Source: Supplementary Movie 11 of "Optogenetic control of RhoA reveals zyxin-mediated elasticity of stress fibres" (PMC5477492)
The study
The authors use light to recruit a RhoA-specific activator (the DH domain of the GEF LARG) to the plasma membrane in a chosen part of adherent fibroblasts, and study how actomyosin, stress fibres and traction forces behave. RhoA signals to formins and to ROCK, which acts on myosin II.

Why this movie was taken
It is the rescue condition of a zyxin experiment. The cells are zyxin(-/-) mouse embryonic fibroblasts in which zyxin was put back as EGFP-zyxin. The single grey channel shows mApple-MLC (myosin light chain), which marks myosin. White boxes mark the region lit with 405 nm light. The standard protocol is one confocal image every 20 s for about 45 min: roughly 15 min before activation, 15 min with local light pulses, 15 min after the light stops. The printed clock (min:sec) runs from 00:00 to 45:20. Scale bar 10 µm.

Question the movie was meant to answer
In cells with zyxin restored, how do myosin intensity and movement along stress fibres behave before, during and after local RhoA activation?

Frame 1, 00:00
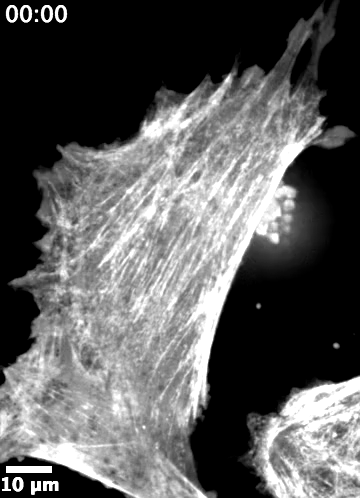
This fibroblast is holding steady tension on its substrate through stress fibres, contractile bundles of actin and myosin II that are normally anchored at focal adhesions. mApple-MLC shows where the motor sits: in many near-parallel fibres along the long axis of the central cell, and most densely in a thick bundle along its smooth, inward-curving free edge. Such concave edges typically form where a contractile bundle spans distant anchor points. The thin marginal protrusions carry much less myosin, and the neighbouring cells have strong edge bundles too.

In fibroblasts generally, RhoA sets this tension: formins build actin, while ROCK raises myosin light chain phosphorylation and so motor activity. Zyxin sits at adhesions and at α-actinin-rich sites along the fibres, where under strain it helps recruit α-actinin and VASP to reinforce and repair actin. The restored EGFP-zyxin is not shown in this channel.

No activation box is present, so this is the basal state, with myosin already assembled on fibres before any light-driven RhoA activity. The test is whether local RhoA activation adds myosin and pulls fibres toward the lit region, and whether they spring back afterwards, as an elastic structure would. One frame cannot show flow, and the edge bundle is near display saturation, so further gains there could be hidden.

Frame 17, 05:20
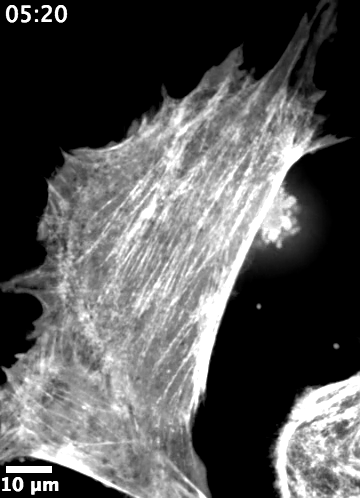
The fibroblast keeps its contractile core in place while its margin turns over, so baseline tension is maintained alongside ordinary protrusion and retraction. The myosin-bearing stress fibres and the dense edge bundle hold their arrangement, but fibre material is not still: in the lower half of the cell it creeps toward mid-cell at up to about 0.2 µm/min, roughly 1 µm over these five minutes, and the upper half creeps the opposite way more slowly. The two ends thus converge on the middle, like the centripetal flow known from other spread fibroblasts, probably driven by basal myosin II with actin added at peripheral adhesions.

The rim is livelier. A thin, myosin-poor protrusion extends between the upper spikes from about 02:40, probably driven by actin polymerisation. The opposite side pulls in over the same minutes, leaving concave arcs around a lengthening spike, and the flap at the upper end of the edge bundle narrows to a point. Such arcs are expected where contractile cortex draws in membrane between adhesions.

The neighbour across the gap gradually loses its ruffled protrusion, leaving a smooth, myosin-rich edge. No activation box has appeared, so none of this can be credited to light-driven RhoA; it sets the background motion, including a slow inward flow, against which the response must be judged.

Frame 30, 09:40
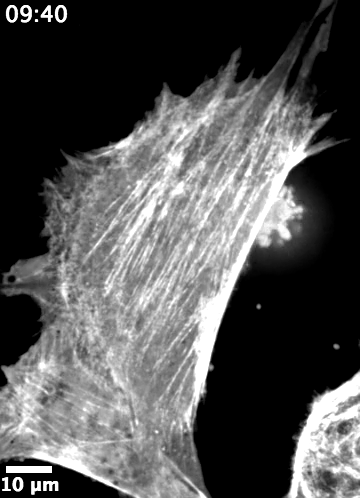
The fibroblast still holds its contractile core in place while its edges trade protrusion for retraction. The myosin-bearing fibres keep their spacing and direction, and the edge bundle its curve. The slow centripetal creep continues: material in the lower half moves about 0.5–1.8 µm toward mid-cell over this interval, except near the edge bundle, while the upper half moves inward by less. Basal tension is therefore steady, with actomyosin slowly turning over rather than frozen. Some central fibres stand out more sharply.

The protrusion between the upper spikes does not last: from about 07:20 it draws back, leaving spikes joined by concave edges, as if adhesions hold at the tips while membrane between them retracts. On the opposite side, a thin, myosin-poor sheet spreads along the long spike, probably by actin polymerisation.

The neighbour retreats by about 3–4 µm, gradually, behind its dense myosin rim, consistent with cortical contraction outcompeting adhesion there. The blebbed body beside the edge bundle keeps reshaping, though its owner is unclear.

With no activation box yet, strong retraction here is spontaneous, so edge movement alone will be a poor readout of RhoA activation.

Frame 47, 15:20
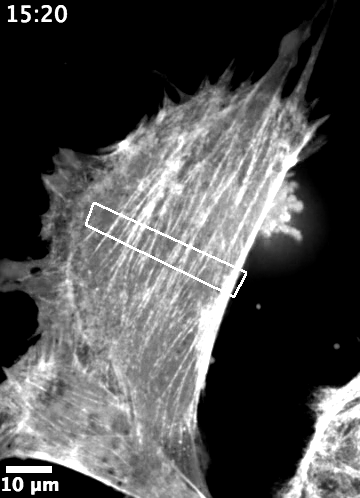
The fibroblast reaches the start of RhoA activation with its contractile core essentially in its basal arrangement: the myosin-bearing fibres and edge bundle persist, and the slow convergence toward mid-cell has eased to about 0.1 µm/min over the last minutes. The activation box now crosses many parallel fibres midway along their length, near where the two halves converge, and reaches the edge bundle. Light there should recruit LARG's DH domain and load RhoA with GTP, but myosin shows no distinct local gain yet. That is plausible, since formin-driven assembly and ROCK-dependent myosin activation take time to build up. The fibres look slightly softer than at 09:40, perhaps from bleaching or focus, so later gains need comparing with fibres outside the box.

The margins keep remodelling independently. The upper extensions thin, one leaving a rounded swelling on a narrow strand, consistent with retraction against tip adhesions. The neighbour, earlier retreating, reverses from about 12:40 and pushes out a ruffled protrusion, probably through renewed actin polymerisation. This began before the box and outside it, so it is not a light response.

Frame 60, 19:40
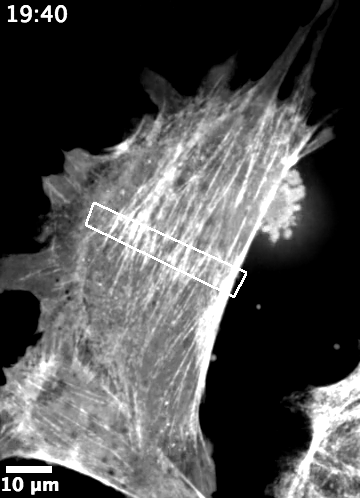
The fibroblast is now responding to local RhoA activation: its stress fibres gain myosin in the lit strip and are pulled into it from both sides. The response starts almost at once. mApple-MLC in the strip rises from about 15:40, within tens of seconds of the first marked light, and by 19:40 the strip is roughly a quarter brighter relative to an unlit neighbour. Stretches just below the strip meanwhile lose about 7%, so general brightening or a focus change cannot explain it. The likely cause is ROCK-driven light chain phosphorylation, which promotes myosin filament assembly, with formins adding actin.

Fibre material above the strip accelerates from under 0.1 to about 0.3 µm/min in the first 80 seconds and then to 0.5–0.6 µm/min, covering about 2 µm by 19:40. Material below, already creeping inward before the light, speeds up to about 0.35 µm/min and moves 1–1.7 µm, except near the edge bundle. The lit segments thus pull harder than their flanks, and the local gain probably combines recruitment with transport. The saturated edge bundle keeps its curve.

Thin, myosin-poor lobes spread from the upper margin, and the neighbour keeps protruding; with such active edges at baseline, neither can be credited to the light.

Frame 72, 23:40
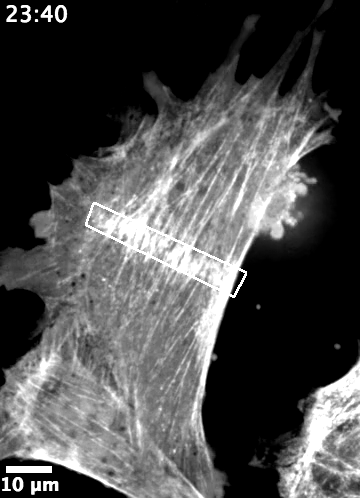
The fibroblast has concentrated its stress-fibre myosin into a nearly continuous band inside the lit strip, so RhoA activity appears to stay local while its contractile output builds. mApple-MLC rises most clearly through about 22:20, then nears display saturation, so the later plateau may not be real. Fibres outside the strip do not brighten with it; those on both flanks dim, which argues against cell-wide activation.

Both flanks keep feeding toward the strip. Many fibres a little farther above it advance by about 2–3 µm over these four minutes, at a steady 0.5–0.6 µm/min, and material below comes up by about 1–2 µm, while myosin inside the strip hardly shifts. Convergence on a stationary centre means the fibres shorten within the lit segment. Recruitment from the cytosol probably adds to this transport, but their shares cannot be separated here. Fibres remain continuous across the strip, with no obvious break; whether zyxin is reinforcing them cannot be seen here.

The upper edge bundle becomes less distinct from about 21:40 as the blebbed body's signal overlaps it, leaving myosin loss and overlap hard to distinguish. One upper protrusion elongates, continuing the earlier edge activity.

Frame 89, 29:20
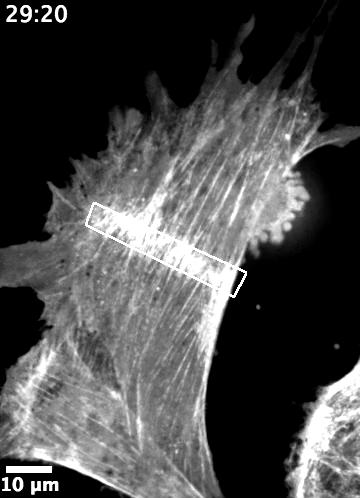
The fibroblast keeps pulling its stress fibres into the lit strip for as long as RhoA is driven, so the response is sustained contraction rather than a brief pulse. Material above the strip moves in by another 2–3 µm and material below by roughly 1–3 µm, least beside the edge bundle; the speed above eases only late, from about 0.55 to 0.4 µm/min. Since the light came on, upper-flank material has advanced about 5–7 µm. The myosin band also fills in toward the strip's far end from the edge bundle and spills slightly above it there, through inward transport, new filament assembly or some spread of active RhoA. Saturation hides how much is still being added.

No fibre visibly snaps, consistent with zyxin-supported reinforcement but not proof of it. The edge bundle dims just above the strip and thins toward the lower end, as the flanking fibres also dim, possibly from myosin redistribution, although the blebbed body still obscures its upper part.

A new myosin-poor protrusion extends sideways from the upper corner. The neighbour has drawn in most of its ruffles by about 28:20 and again has a steeper, myosin-rich edge, continuing its spontaneous cycling. The strip is still marked, so recoil remains untested.

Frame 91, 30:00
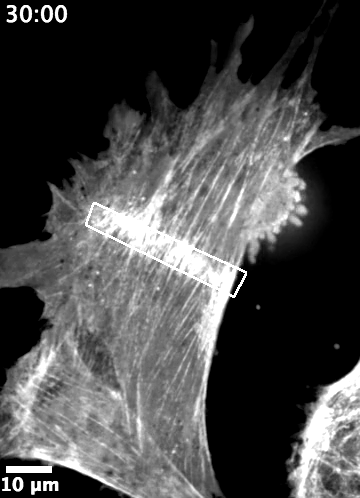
The fibroblast is still contracting on its lit strip over these 40 seconds, although the interval is too short for its appearance to change. The myosin band still fills the strip and the fibres run through it unbroken. Fibre material above, including the bright tapered segment, advances by about 0.2–0.4 µm, and material below by slightly less, matching the roughly 0.4 µm/min seen just before. The pull has therefore not stopped. The strip is still marked, so this state is a useful reference for any later recoil or myosin loss.

Faster changes occur in the blebbed body, whose blebs swell, shrink and change shape within 20–40 seconds. In other cells, pressure inflates membrane that has come free of the cortex, and a rebuilt actomyosin cortex then pulls it back. This blebbing predates the light, so it is not evidence of a light response. A myosin-poor lobe on the fibroblast's upper flank also spreads by roughly 1 µm, probably by actin polymerisation, so the edge remains active while the contractile core holds its arrangement.

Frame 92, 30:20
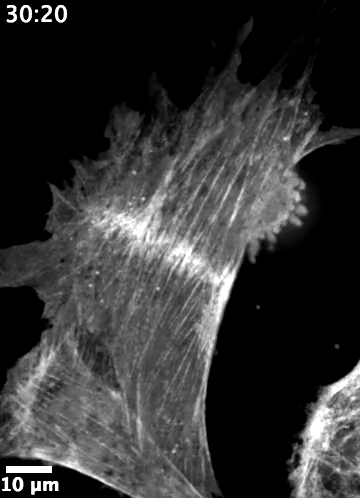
The fibroblast has just entered the recovery phase: the activation box is gone, so LARG recruitment should start to fade, but its stress fibres have not visibly relaxed. The tapered fibre end above the former strip stays put to within a fraction of a micrometre, and the myosin band persists. A delay is expected, since the recruited activator must leave the membrane, RhoA-GTP must be hydrolysed and light chains dephosphorylated before tension falls.

The apparent drop in myosin is not a biological loss: the unlit neighbours and the blebbed body dim at the same moment, which points to a display or illumination change.

With saturation largely lifted, mApple-MLC proves uneven across the strip, densest in patches and where the edge bundle crosses it, so the earlier "nearly continuous" band was partly a saturation effect. Fibres pass through these patches without visible gaps, leaving the network mechanically able to recoil. Intensity from here is best judged relative to fibres outside the strip.

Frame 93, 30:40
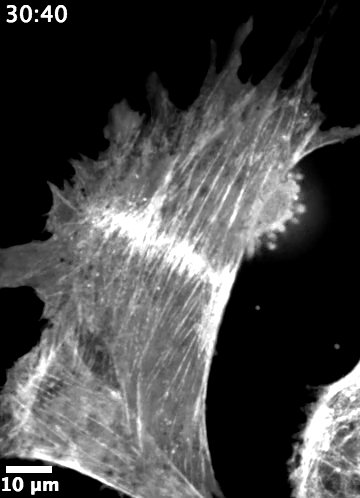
The fibroblast is still holding its contraction, with no recoil visible within the first 40 seconds or so after its last marked activation. The myosin band keeps its shape and position, and fibre material on both flanks is in fact still edging toward it, at about 0.23 µm/min above, compared with 0.4 just before. The pull on the flanks has thus weakened but not reversed. Probably enough RhoA-GTP, ROCK activity or phosphorylated light chain persists to sustain tension while LARG leaves the membrane, although this movie does not report any of these.

The apparent myosin recovery is not new recruitment: the unlit neighbours and blebbed body brighten together, confirming that the dip at 30:20 was an imaging change. With the band saturated again, an early, modest myosin loss could be hidden, making fibre movement the safer readout.

The blebbed body's finger-like blebs become shorter and rounder, continuing its rapid cycling, which began before the light.

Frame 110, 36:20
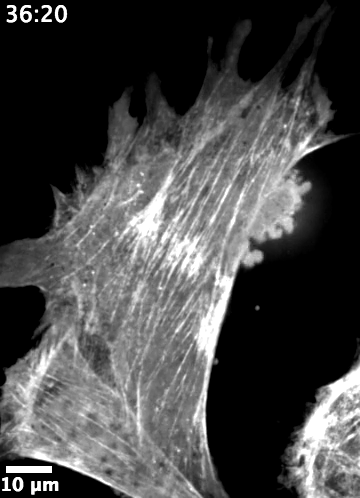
The fibroblast is now losing its RhoA-driven contraction: myosin leaves the former lit strip while the stress fibres remain. The mApple-MLC band begins thinning by about 32:40. The end far from the edge bundle fades most, and the rest breaks into patches through which separate fibres can be followed. Neighbouring cells stay bright, so bleaching cannot explain this. RhoA-GTP has probably been hydrolysed and light chains dephosphorylated, letting myosin filaments disassemble.

Movement lags behind and then turns. Material above the strip keeps creeping inward by another 0.3–0.8 µm until about 33–34 min, stalls, and by 36:20 is starting back out. The first recoil is in and just above the far part of the strip, where myosin-rich fibre material has moved about 0.5–1 µm away; below, the inward creep continues at about its basal rate. A few isolated bright dots above the strip move away faster, by about 2 µm, and probably do not report the fibres. The bright head of the edge bundle withdraws by about 2 µm, mostly from myosin loss, since fibres beside it shift only about 0.5 µm.

Edges keep cycling: the sideways protrusion narrows to a spike, a myosin-poor lobe spreads above it from about 34:20, blebs extend down the free edge, and the neighbour across the gap ruffles again.

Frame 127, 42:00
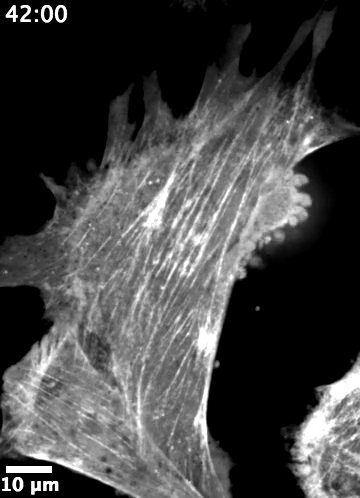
The fibroblast's stress fibres now recoil in earnest as the light-induced myosin disassembles, so it is returning toward its basal contractile state. Between 36:20 and 42:00 fibre material just above and in the upper part of the former strip slides away from it by about 1–2 µm, fastest on the far side from the edge bundle, and the dense tapered patch there moves with it. Material below barely moves back, apart from fibres beside the edge bundle, which shift about 1–1.5 µm outward. The former lit segments are therefore lengthening again, as expected when local pulling drops and stretched flanks draw them out. Recoil is uneven: the bright tapered segment nearer the edge bundle shows no return.

The central mApple-MLC patch meanwhile breaks up into separate fibres, leaving small remnants, while the tapered patch shrinks but persists. The unlit neighbour's rim stays bright, so bleaching is unlikely; myosin filaments are probably being lost as RhoA and ROCK activity fall. The edge bundle's bright stretch shortens from its upper end by some 12 µm while its lower limit stays put, far more than fibres there move, so that is mostly myosin loss. Fibres remain unbroken, consistent with zyxin preserving them.

Myosin-poor sheets fill in beside the sideways spike and spread outside the lower edge bundle. Lower tension could permit this, but such protrusion also occurred before light.

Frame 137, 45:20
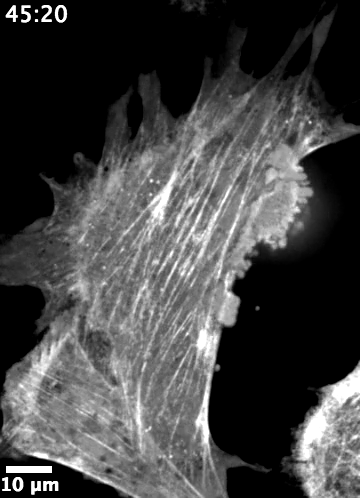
The fibroblast ends the recording close to its basal contractile state, with most of the light-induced myosin gone and the stress fibres intact. Relative to the unlit neighbour, myosin in the former strip is back near its level before the light. The central mApple-MLC patch thins further into separate fibres. The tapered patch farther from the free edge loses its lower end and still slides away by about 1 µm, so disassembly and a slowing recoil run together. The edge-bundle cluster persists, so recovery is uneven.

Overall, myosin accumulated and fibres drew inward under RhoA activation; afterwards myosin fell over minutes and, after a delay of about three minutes, many upper-flank fibres slid back by 1–3.6 µm, regaining roughly half of the distance they had been drawn in. Unbroken, recoiling fibres fit zyxin-supported elasticity, but this cell alone cannot prove zyxin's role.

Blebbing continues along the edge bundle: a bleb appearing by 42:40, beyond the lower end of the blebbed body, grows into a lobe about 4 µm wide and 7 µm long, and another broad lobe spreads at that body's upper end. Their persistence suggests slow cortical retraction or early cell spreading. A thin, myosin-poor process also extends from the lower margin toward the neighbour, probably actin-driven. Neither can be tied to the earlier light.

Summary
The fibroblast carries tension along actin–myosin stress fibres and a dense bundle at its concave edge. Before activation, from 00:00 to about 15:00, these structures kept their arrangement while fibre material crept slowly toward mid-cell, at up to about 0.1 µm/min from above and 0.2 µm/min from below, and the margins protruded and retracted spontaneously.

The activation box is present at 15:20. Light there should recruit the LARG DH domain and activate RhoA, with ROCK activating myosin II and formins adding actin. mApple-MLC rose in the strip from about 15:40 and formed a near-saturated band by 22:20–23:40. Both flanks accelerated toward it at once, to about 0.55 µm/min above and 0.3 below, until the light stopped, so the lit segments pulled harder than their flanks.

The box was gone by 30:20. Inward creep slowed but continued until about 33 min. Myosin thinned from about 32:40, and many upper-flank fibres then slid back, still moving at the end. By 45:20 the band had largely dispersed into separate, unbroken fibres, probably as RhoA and ROCK activity fell.

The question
The movie answers it for both myosin and movement. Before activation, myosin was steady and flow slow and centripetal. During it, myosin rose locally within tens of seconds, the flanks dimmed, and material moved in by about 5–7 µm from above and 2–5 µm from below, least beside the edge bundle. Afterwards, myosin fell to near its earlier level relative to an unlit neighbour, and many fibres above the strip recoiled by 1–3.6 µm, about half of what they had been drawn in; fibres nearer the edge bundle recoiled little, and most below did not return. Recoil was therefore substantial but partial and one-sided. Saturation hides the peak, and the 30:20 dip was an imaging change.

In the companion zyxin-null movie, myosin also rises and disperses, but fibres are drawn in only about 2–5 µm, and outward flow above the strip is brief, near 0.1 µm/min around 33–36 min; about a fifth of the displacement is regained. An NIH 3T3 cell expressing mApple-MLC recoils on one side at 0.15–0.3 µm/min to the end, more like the rescued cell. This fits zyxin restoring elastic return, in line with its known role in stabilising and repairing strained stress fibres [PMC3749209], but each condition is one cell.

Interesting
First, the flanks lose myosin reversibly. Relative to an unlit neighbour, fibres above and below the strip dim by roughly 10–15% during activation and regain most of it by 45:20, and the edge bundle away from the strip does much the same. The lit strip may draw on a limited myosin pool, or fibre material may simply be carried in and out. Confidence is moderate for the change, low for the cause; unsaturated imaging, photoactivatable MLC and unlit controls would test it.

Second, recoil is asymmetric. Fibres above the strip slide back, most on the side far from the edge bundle, while those below keep creeping inward at about their basal rate. Ongoing centripetal flow may oppose recoil on one side, or anchorage may differ between the two ends. The dense tapered cluster that ends above the strip is partly basal, myosin-rich fibre drawn down and then returned, not only light-induced myosin that resisted disassembly. Confidence is high for the asymmetry, low for the cause; imaging adhesions together with local traction would test it.

Third, broad lobes form along the edge bundle late in the movie, perhaps a rounded cell switching from blebbing to spreading. Confidence is low, since their owner is unclear; membrane and actin labels in three dimensions, with unlit controls, would resolve it.

